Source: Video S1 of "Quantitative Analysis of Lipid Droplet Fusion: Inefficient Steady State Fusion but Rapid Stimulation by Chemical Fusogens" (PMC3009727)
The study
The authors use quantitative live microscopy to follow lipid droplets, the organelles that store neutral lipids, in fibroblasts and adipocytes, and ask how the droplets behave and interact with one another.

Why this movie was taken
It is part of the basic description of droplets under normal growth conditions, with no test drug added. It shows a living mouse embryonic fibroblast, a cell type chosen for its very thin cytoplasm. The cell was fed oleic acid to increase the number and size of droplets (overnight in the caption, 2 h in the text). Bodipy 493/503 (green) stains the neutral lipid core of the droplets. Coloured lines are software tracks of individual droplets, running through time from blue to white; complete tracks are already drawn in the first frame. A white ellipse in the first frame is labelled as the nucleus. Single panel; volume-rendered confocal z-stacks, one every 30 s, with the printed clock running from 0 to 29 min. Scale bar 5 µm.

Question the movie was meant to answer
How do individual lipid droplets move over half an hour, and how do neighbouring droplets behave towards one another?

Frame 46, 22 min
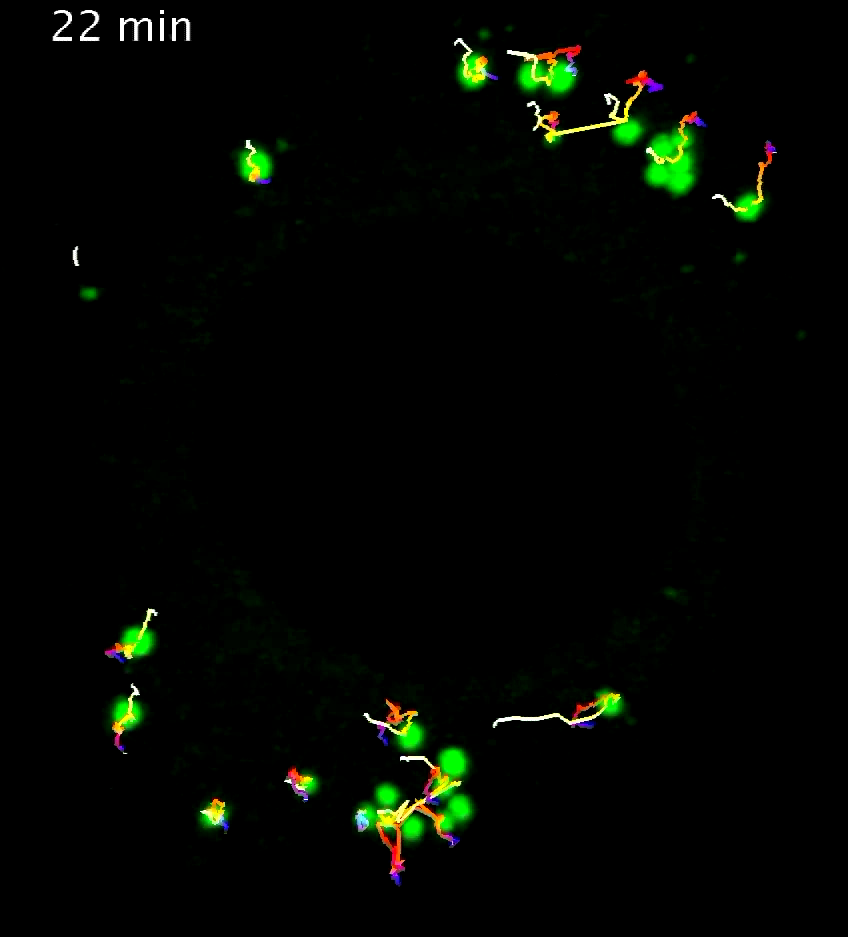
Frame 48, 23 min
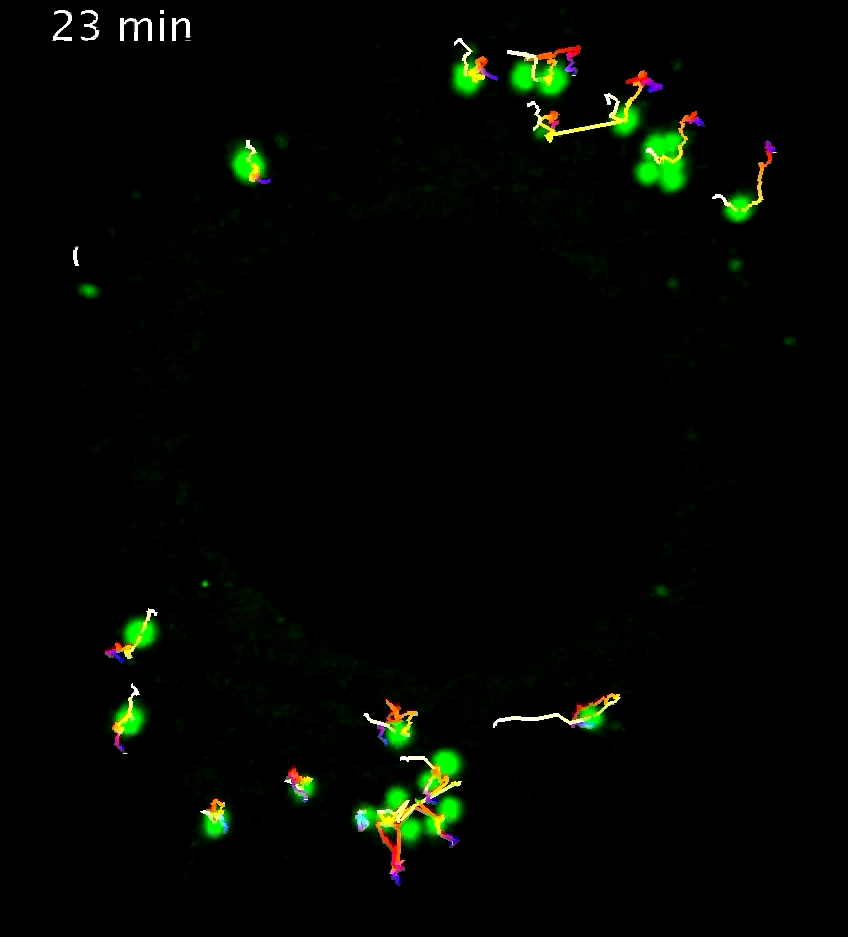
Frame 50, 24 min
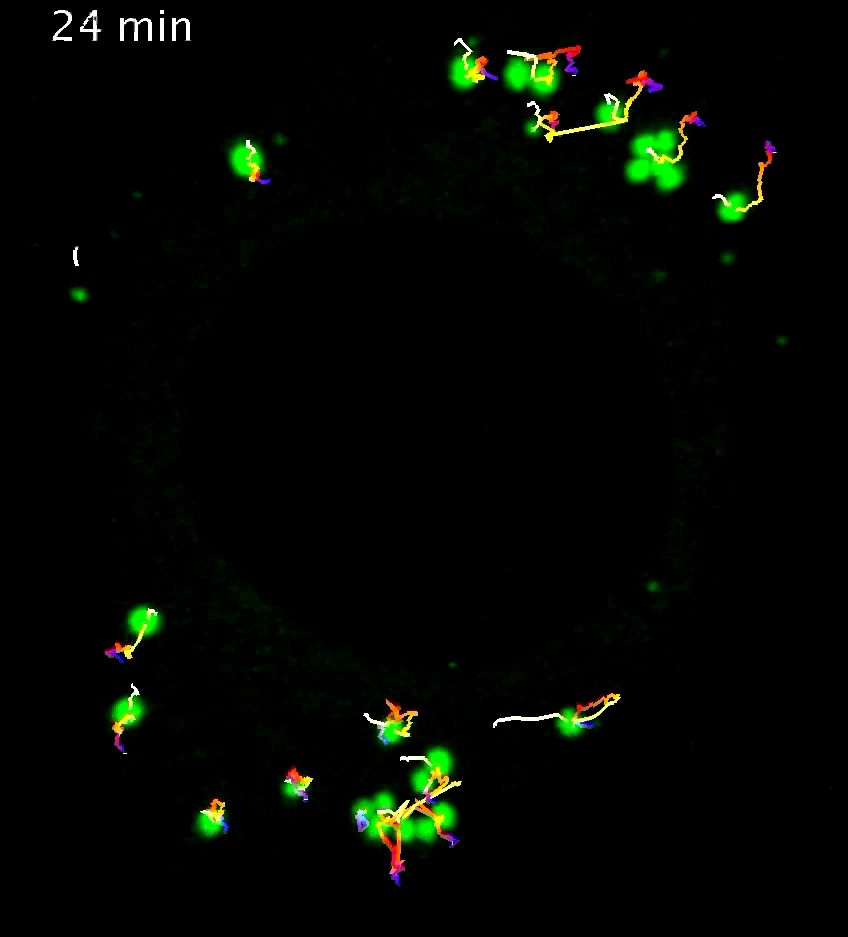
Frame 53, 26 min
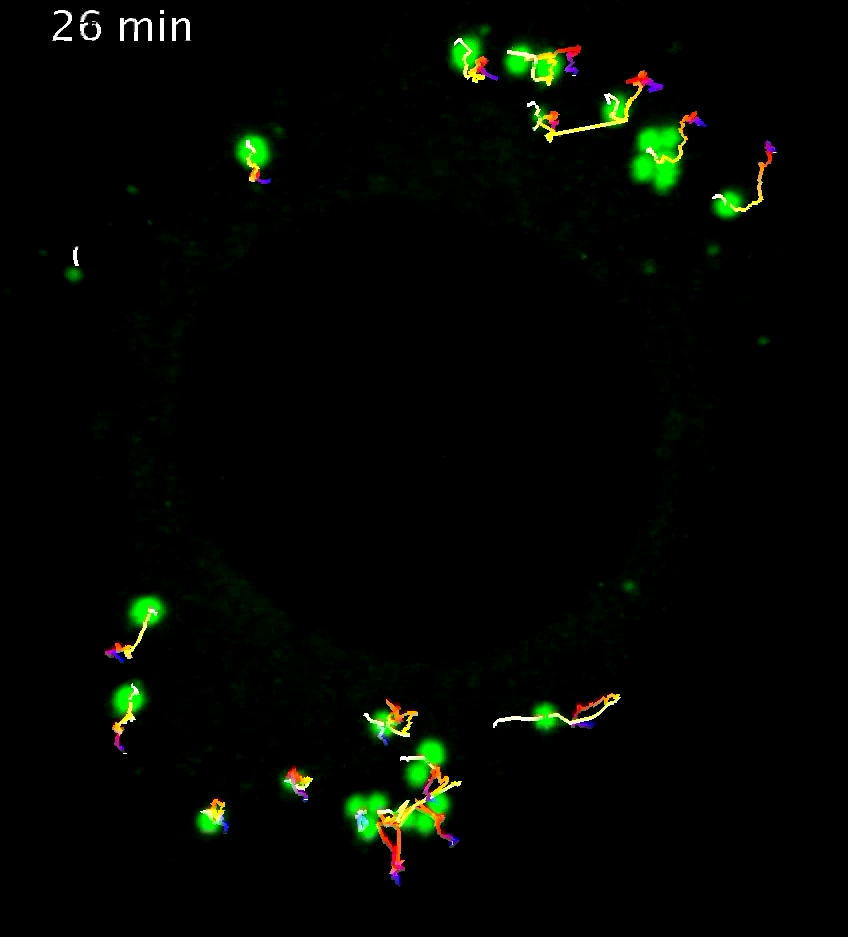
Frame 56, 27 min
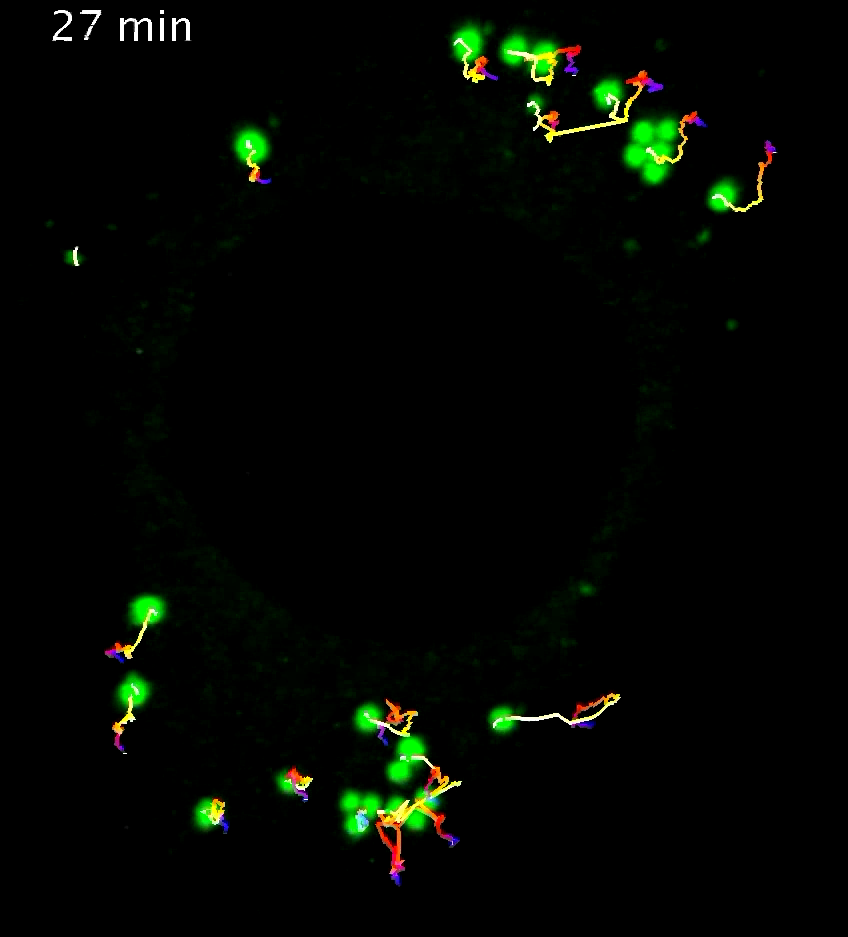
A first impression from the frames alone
Droplets all round the cell leave confined jostling for directed movement within the same few minutes. Seen: from about 22-25 min, droplets that had mostly wandered locally begin straighter moves. The lower-left solitary droplet runs up and inward by more than 1 µm and stops. The droplet below the nucleus travels sideways by about 4-5 µm. The right-flank spots move inward, and the upper droplets and far-left spot move up. The late (pale) ends of several drawn tracks are their straightest parts. Directions differ by flank, so rigid stage drift cannot explain all of it. Inference: the trigger is probably cell-wide (a contraction, retraction or nuclear repositioning) and not many independent motor runs. Earlier notes described these moves one at a time and did not treat their shared onset as one event.

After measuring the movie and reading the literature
Late droplet "runs" mostly reflect shared cell movement
In the last eight minutes of this one cell, 21 of 23 tracked droplets and spots shift left together with the nucleus, so most of the apparent switch to directed droplet movement is droplets being carried along, with a few making extra moves of their own.

What cannot be tested comes first. This is one cell and one episode, with no membrane, actin or brightfield channel, no fixed landmark and no second untreated fibroblast movie. The cause of the late movement is therefore unknown, and stage drift may supply part of it.

The late moves themselves are real. Re-tracking 23 droplets and spots reproduces them, including about 5 µm sideways for the droplet below the nucleus. In frames 44-60, 21 of 23 move left and 20 of 23 move up. Raw runs begin together more often than in a time-shift null.

The informative feature is the nucleus. Faint haze outlines it as a dark void, and an ellipse fit shows it moving 2.0 µm left and 1.5 µm up in the same frames. Median droplet displacement follows it through the whole half hour (r=0.94 and 0.92), including an early upward and a later downward drift. So the early period was not just confined jostling, and the late episode is the largest of several shared shifts.

Rigid drift is not the whole account. The droplet field narrows horizontally by about 8% late, a result that survives removing the lower-left pair, the leftmost four or any single track, and merging clusters into 16 units. The nucleus narrows from 19.6 to 18.6 µm at unchanged height. This fits a cell body that shifts left while narrowing. Against a unique event, a slower vertical shortening of about 7% came earlier, and a third of the horizontal narrowing preceded frame 44. Haze brightening also allows a focus or thickness change.

The claimed change in droplet behaviour does not hold up. Fitted onsets scatter; with rigid motion removed, the common direction disappears and speed does not rise. Synchrony beyond shared motion is above chance in only one of eight correction and run-length tests. A few structures, chiefly the solitary droplet, outrun the local flow; motor runs are plausible for these but untested.

Video S2 shows a larger common slide, in a drugged cell; S5 only slow drift. Neither is a repeat.

The paper draws these tracks in Figure 1a and concludes little directional movement from a 2.2 µm mean displacement. I found no mention of shared motion or drift correction. Removing common motion lowers this cell's displacement from 2.31 to 1.82 µm, which favours the authors' conclusion. Organelles carried by cell movement are ordinary; what remains is a caution about tracking without correcting for it.

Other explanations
1. Rigid stage or field drift as the whole account: it cannot give the x narrowing, the narrower nucleus or the two lower-left droplets going right. 0.12 alone; as part of the translation it cannot be excluded.

2. Independent motor runs coinciding by chance as the whole account: 21 of 23 tracks share a direction with the nucleus, and raw synchrony beats the null. 0.06. For the solitary droplet a motor run is plausible, not tested; it had moved 1.5 µm the other way earlier.

3. Cell-wide switch in droplet motility: after shared-motion removal speed does not rise, and synchrony is above chance in 1 of 8 correction/run-length tests. 0.05.

4. Focus, display or splice artefact: no repeated or spliced frames in the finding's span (the one large difference is removal of the nucleus label). Haze rises from 1.9 to 3.2-3.4 grey levels and two of three checked droplets appear 10% or more larger, so a focus or thickness change is possible and could bias nuclear width. It would not carry droplets sideways. 0.12 as the source of the narrowing, less for the shift.

5. Light-induced shape change: a possible cause of the best explanation, not an alternative. In fibroblasts illumination relaxed force first, with shape changes not seen for 15-30 min (PMC4686977). No low-light control; cannot tell.

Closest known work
Nearest: PMC3009727 (opened): same cell, same tracks; it does not separate shared motion from droplet motility. New here is only that separation, in one cell.

PMC6125338 (opened, passages): vesicles in fibroblasts; drift removed by registration before tracking; myosin II affects mobility. Differs: 30 s records, no cell-scale episode.

PMC4895713 (opened, passages): fungal peroxisomes and lipid droplets drift together poleward by actin/myosin-5 when microtubule transport is absent. Differs: organism, cause, time scale.

PMC4686977 (opened, passages): light alters fibroblast contractility; no droplets.

PMC8718804 (opened, passages): blue light and motility; no droplets.

PMC4079688 (search abstract only): nuclear and cell-centroid movements coupled in U87 glioma cells.

That organelles are carried by cell migration and contraction is established knowledge.

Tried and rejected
Synchrony beyond shared motion: my first affine test gave p=0.008; repeating at four run lengths gave p=0.91, 0.94, 0.0025, 0.18, so dropped. Clockwise rotation about the nucleus: +4.2° median, 16 of 23 positive, but signs differ by flank, as a moving nucleus alone could give. Isotropic contraction toward the nucleus: median radius change -0.04 µm. Rotation adds only 2-3% to translation in the late windows. S2 shift crashed once, rerun. Ten searches gave no report of a shared late droplet episode.

